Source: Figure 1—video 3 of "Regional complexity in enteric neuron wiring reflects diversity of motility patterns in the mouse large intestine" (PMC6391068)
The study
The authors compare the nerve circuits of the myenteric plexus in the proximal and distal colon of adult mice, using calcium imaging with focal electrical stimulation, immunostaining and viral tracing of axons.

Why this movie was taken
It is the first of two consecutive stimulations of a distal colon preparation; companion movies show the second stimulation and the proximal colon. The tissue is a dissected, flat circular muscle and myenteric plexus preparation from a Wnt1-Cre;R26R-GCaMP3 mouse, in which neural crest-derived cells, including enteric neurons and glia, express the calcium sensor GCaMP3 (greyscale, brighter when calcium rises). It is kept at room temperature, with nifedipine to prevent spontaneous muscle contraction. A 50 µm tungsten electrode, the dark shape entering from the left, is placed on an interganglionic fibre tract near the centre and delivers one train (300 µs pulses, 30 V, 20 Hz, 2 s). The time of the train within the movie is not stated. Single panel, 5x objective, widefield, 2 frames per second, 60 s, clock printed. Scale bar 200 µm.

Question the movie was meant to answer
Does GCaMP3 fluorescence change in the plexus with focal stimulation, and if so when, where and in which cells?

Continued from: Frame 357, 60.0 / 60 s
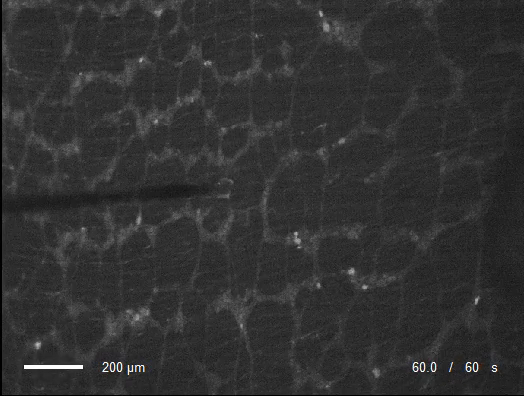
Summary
The myenteric plexus links ganglia through axon tracts, so stimulating one tract can recruit distant neurons through spikes travelling back along axons, through synapses, or both. Before the train only one weak, isolated transient appeared (4.5 to 7 s). A faint, widespread rise began in the 10.0 s frame, and at 10.5 s, when "ES 1" appeared, about 60 or more scattered cell bodies, tracts, ganglionic neuropil and fine fibres in the circular muscle were lit, some cells more than 600 µm from the tip. The neurons probably took in calcium through voltage-gated channels with each spike. Cell bodies peaked at 11.0 to 12.0 s. Fibres peaked earlier and were falling by 11.5 s. After the train the cell bodies lost calcium gradually and unevenly, most reaching half by 13.5 to 16 s and rest by 30 to 40 s, probably through pumping, exchange and slow sensor decay. Between about 13.5 and 40 s, over a dozen single sites switched on or re-brightened, each for about 3 to 15 s. No wave spread and the network did not sustain itself. The ganglia held position, consistent with nifedipine, so motor output remains untested.

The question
Yes: GCaMP3 fluorescence changes with stimulation. The movie answers when and where clearly, but which cells only partly. Comparing 0.5 with 11.5 s shows responders in ganglia on both sides of the electrode, densest around and behind its tip; 14.0, 25.5 and 60.0 s show recovery. The fast onset at 10.5 s, and bright rims around dark centres, suggest neurons, because glia respond to such trains with a delay (PMC3801083). However, GCaMP3 also labels glia, and neither neuron subtype nor direct versus synaptic activation can be resolved. There is also a delayed response: a cell above the shaft climbs from 10.5 to about 15.5 s, and others come on from 13.5 to 38.5 s, up to more than 600 µm from the tip.

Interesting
First, responders are sparse and biased toward the electrode shaft's side, where about 70% of them lie, with many silent neighbours. This could reflect selective or polarised wiring, but current spread or uneven tissue health could contribute. Confidence is moderate for the pattern, low for the cause. Moving or rotating the electrode, tracing axons and blocking nicotinic receptors would test it.

Second, axons turn down before cell bodies. Muscle fibres are at about a quarter of peak at 13.0 s, when cell bodies still keep about 70%, and the fibres already fall during the train. The tissue does not shift and unresponsive bright cells stay constant, so confidence is high for the order. Thin axons may clear calcium faster, or fail to follow 20 Hz; internal stores or slow synaptic excitation may prolong somatic signals. Faster imaging, warming, and blockers of stores or slow transmission would help.

Third, the delayed events are more than background. In the companion movie of the second train, at least five of the same sites light again after they first fade, four at similar times (for example the loop below the tip at about 21.5 s in both), although a fifth moves about 12 s earlier and several do not repeat. This favours a link to the train, with moderate confidence. Slow synaptic potentials, which last up to 100 s in enteric neurons (PMC9232139), could make neurons fire late; patches of glia also fire sporadically for 20 to 30 s after neural activity in mouse colon (PMC4639702). Abrupt upstrokes favour neurons and delays favour glia, so identity is open. Glial markers, purinergic and slow-transmission blockers, and sham trials would separate these.

